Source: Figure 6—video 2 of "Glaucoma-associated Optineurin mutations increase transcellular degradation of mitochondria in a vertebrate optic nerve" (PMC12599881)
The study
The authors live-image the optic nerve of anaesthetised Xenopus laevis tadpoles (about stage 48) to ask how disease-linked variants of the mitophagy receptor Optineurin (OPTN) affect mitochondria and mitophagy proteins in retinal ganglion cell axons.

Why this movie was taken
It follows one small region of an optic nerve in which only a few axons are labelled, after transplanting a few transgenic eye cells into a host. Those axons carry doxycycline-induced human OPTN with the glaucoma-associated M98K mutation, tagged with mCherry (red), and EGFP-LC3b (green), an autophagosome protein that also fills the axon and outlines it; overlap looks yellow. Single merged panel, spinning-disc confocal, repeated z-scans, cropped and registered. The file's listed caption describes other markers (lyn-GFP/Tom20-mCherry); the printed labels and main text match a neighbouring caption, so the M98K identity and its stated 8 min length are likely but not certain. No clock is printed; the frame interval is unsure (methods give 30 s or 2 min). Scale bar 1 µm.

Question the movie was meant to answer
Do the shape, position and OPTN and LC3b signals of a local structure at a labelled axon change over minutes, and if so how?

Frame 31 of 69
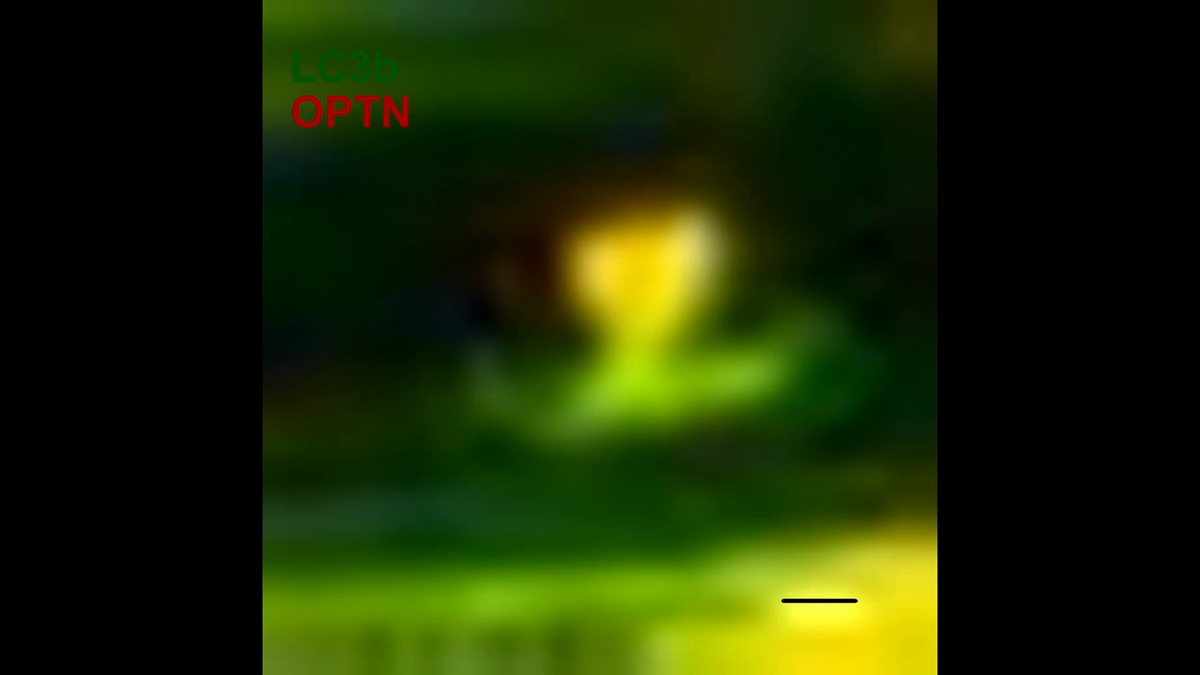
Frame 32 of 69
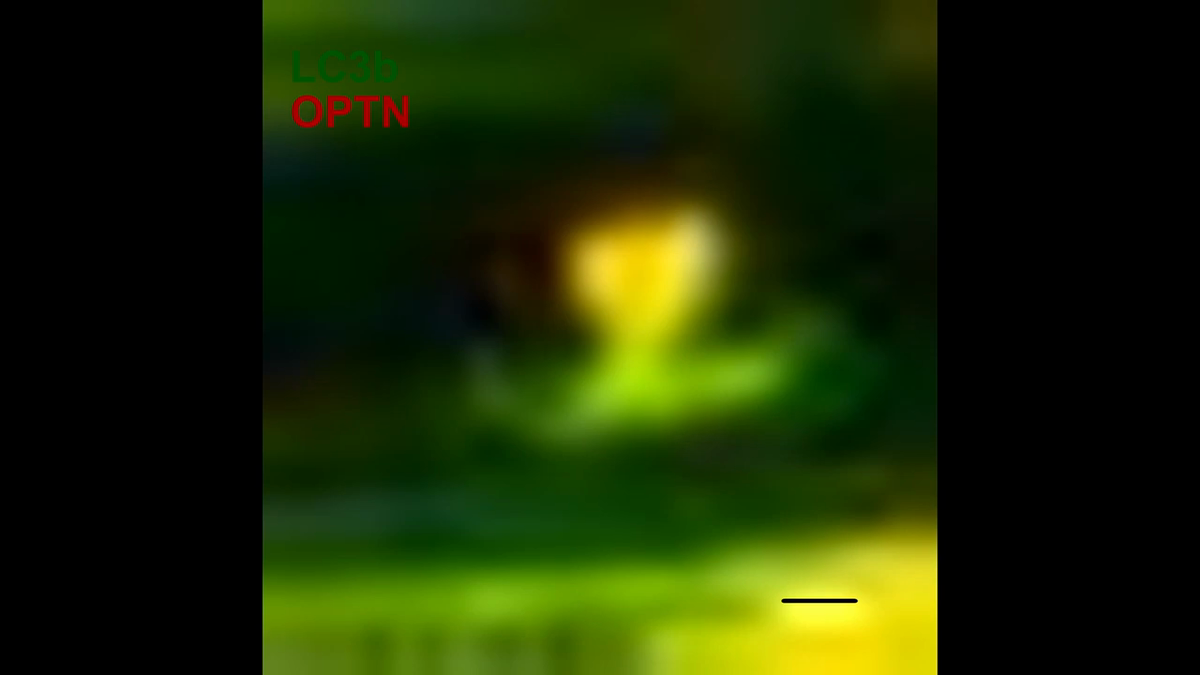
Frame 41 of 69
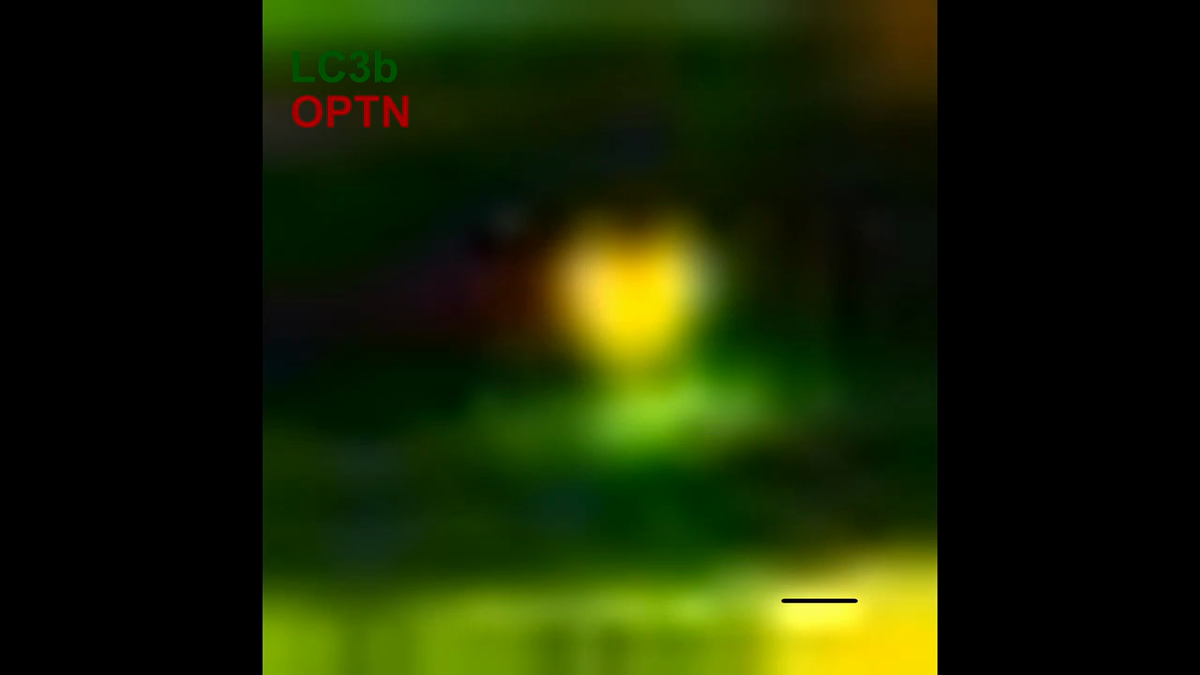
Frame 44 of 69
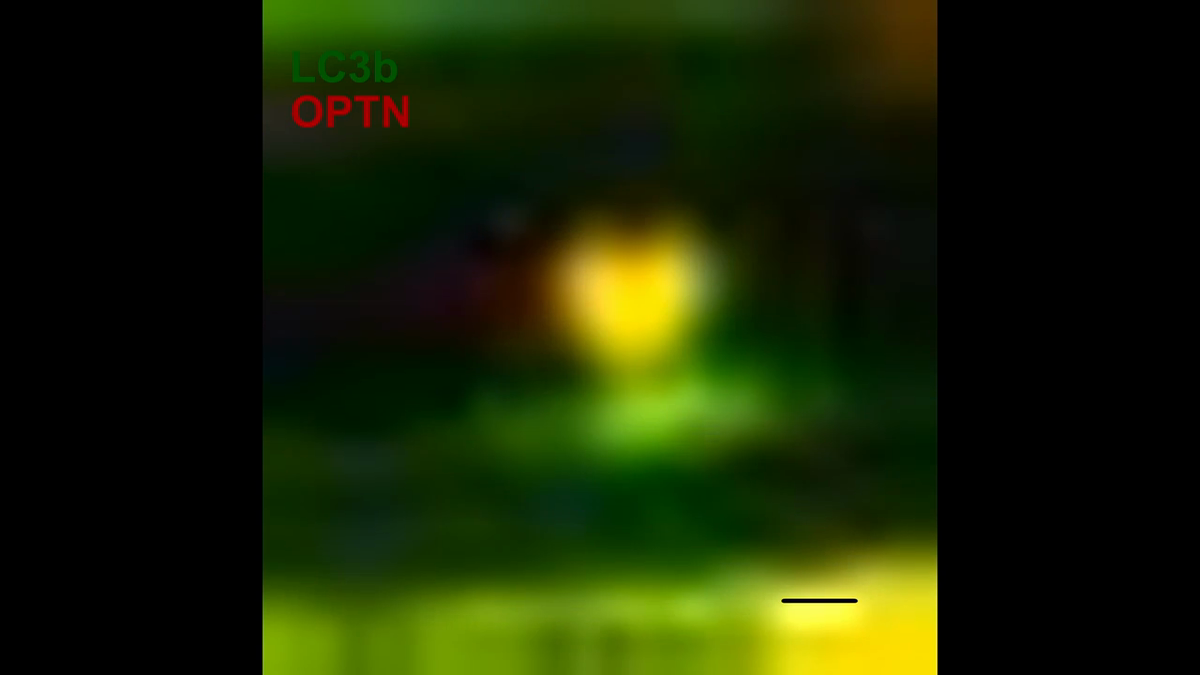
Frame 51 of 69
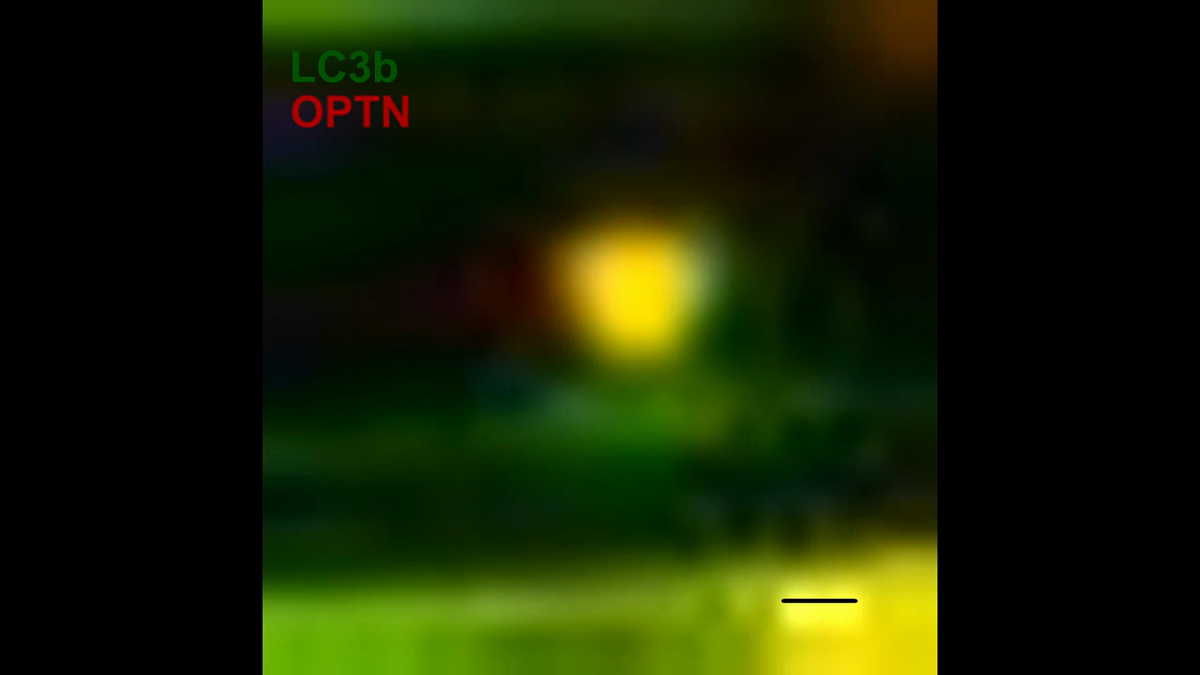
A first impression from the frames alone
Bulb goes from teardrop-on-a-band to rounded and nearly isolated, in the order expected of pinching off. Seen: at frame 31 the bulb tapers into the band. At 41 the neck weakens, at 51 the bulb's lower end rounds off, and at 61-64 only a faint point and an LC3b patch remain. The bulb stays bright and moves only tenths of a micrometre. Inference: a teardrop that rounds as its link is lost fits fission or thinning of a tether, as in shedding of an axonal outpocketing. The band fades rather than being cleanly cut, and the near axon fades too, so tilt or depth shift remains a strong rival. If real, this would be a live view of OPTN- and LC3b-rich material separating from an axonal process within minutes.

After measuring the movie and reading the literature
Bulb's neck fades, but so do neighbouring axons
A bright blob beside a nerve fibre seems to lose its connection to the fibre over about a minute and a half, but both thin neighbouring fibres fade from view first in the same movie, so a change in imaging depth is a likelier cause than the blob breaking off.

What could not be tested comes first: no z-stack is available, so whether this one bulb was ever joined or cut cannot be settled here.

Retinal ganglion cell axons are thought to shed bulbs of worn-out material to astrocytes. The first reader saw a bulb rich in OPTN and LC3b change from a teardrop on a band to a rounded, nearly isolated body, as if pinching off. The appearance is partly real; the interpretation is not supported.

The movie has eight distinct images. Image five matches the paper's panel stamped 2 min, and its plot has eight points to 3.5 min, so the interval is very probably 30 s. In the last four images the band does fade: OPTN to 0.16 and LC3b to 0.41 of maximum, while bulb LC3b stays within 12%.

Three measurements speak against separation. The neck-to-band LC3b ratio runs 0.81, 0.66, 0.71, 0.81, 0.93, 0.78, 0.87, 0.88: the 'teardrop' is the most joined moment of a structure already necked. One step, 0.93 to 0.78, does go the reader's way, but only back to the early range. The bulb-to-band distance stays 1.3-1.6 um without a trend. And 2 of 2 thin neighbouring axons fade first: both halve between images three and four, when band LC3b is still 0.98, and the far axon fades in place rather than leaving the crop. The thick bundle and bulb hold their brightness, against bleaching or rescaling. A plane or sub-volume moving through objects at different depths fits best. Against it, OPTN falls more than LC3b in the band, which uniform defocus would not give.

The authors' pinching-off movie behaves differently (n = 1 bulb). There the bulb's distance to the thin axon jumps by about 1.2 um between successive scans, while that axon's signal holds in all seven images. I do not vouch for that event, since nearby red bodies change at the same step.

The paper cites this movie as loading and plots the band's decline; rounding and neck loss are not mentioned. Loading remains possible, but bulb OPTN is clipped here, and normalising to a fading axon could mimic gain. Fig. 4 and its supplement add nothing on this bulb. Neuronal shedding of bulbs is already known in kind.

Verdict: depth shift 65%, loading 20%, fission 8%. If neck, band and far axon reappear in adjacent slices at 2.5-3.5 min, nothing detached.

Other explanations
1. The authors' reading, OPTN moving from axon into a still attached protrusion (about 20%). For: Fig. 6E plots protrusion OPTN rising about 6.5 to 9.7, then 8.3, and axon OPTN falling about 5.5 to 1.5; band OPTN falls more than LC3b. Against: bulb OPTN is clipped in the movie and its area above a red threshold shrinks from about 1.5-1.6 to 1.3 um2; thin axons fade, and if the reference axon fades too, normalised values are inflated (inference). Untested here.
2. Fission or thinning of the neck (about 8%). For: bulb ends nearly isolated; neck ratio drops 0.93 to 0.78 at frames 35-45. Against: that only returns to the early range (0.66-0.81) and then rises to 0.87-0.88; distance has no trend; 2 of 2 thin neighbours fade. In video 3, called pinching-off by the authors, the bulb's distance to the thin axon jumps from about 102 to 195 px (about 1.2 um) between frames 35 and 45 while that axon's LC3b ridge holds at 53-73 through all 7 images.
3. Bleaching or display rescaling (about 3%). Against: bulb and bundle hold brightness.
4. Another real cause, for example the process moving out of the plane by itself or axonal protein loss in several axons (about 4%). Not testable here.

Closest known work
Nearest, opened: PMC12599881 itself, same movie read as loading, plus a different movie read as pinching-off; differs in that this bulb is not claimed to detach.
PMC10023159 (opened, passages): C. elegans exophers, large neuronal extrusions engulfed by neighbouring skin cells, often with a long nanotube-like connector; same general kind of shedding, but from the soma, in another organism.
Davis et al. 2014, mouse optic nerve head (not openable; known only as cited): mitochondria-filled axonal outpocketings pinched off and degraded by astrocytes.
PMC13648377 (abstract opening only): OPTN mitophagy in rat hippocampal neurons; no shedding in the part seen.
Left as new: only the caution that thin neighbouring axons fade before the band in this movie, which I did not find stated.

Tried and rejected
Row profiles and fixed-threshold widths suggested a disappearing neck but cannot separate thinning from dimming, so a saddle-to-band ratio was used and repeated with background subtraction and three smoothings. The OPTN saddle is uninformative from frame 35, where no separate band peak exists. The first far-axon measure jumped to the image edge once the axon faded and left open that it had moved out; ridge tracking in other columns showed fading in place. In the leftmost columns some green remains or appears at the top edge at frames 35-55 (84-117), so not everything above dims. Bulb OPTN gain could not be tested because it is clipped. Adjacent z-slices, photobleaching and a membrane marker cannot be tested from these files. Searches did not find Davis 2014 or the original exopher paper.

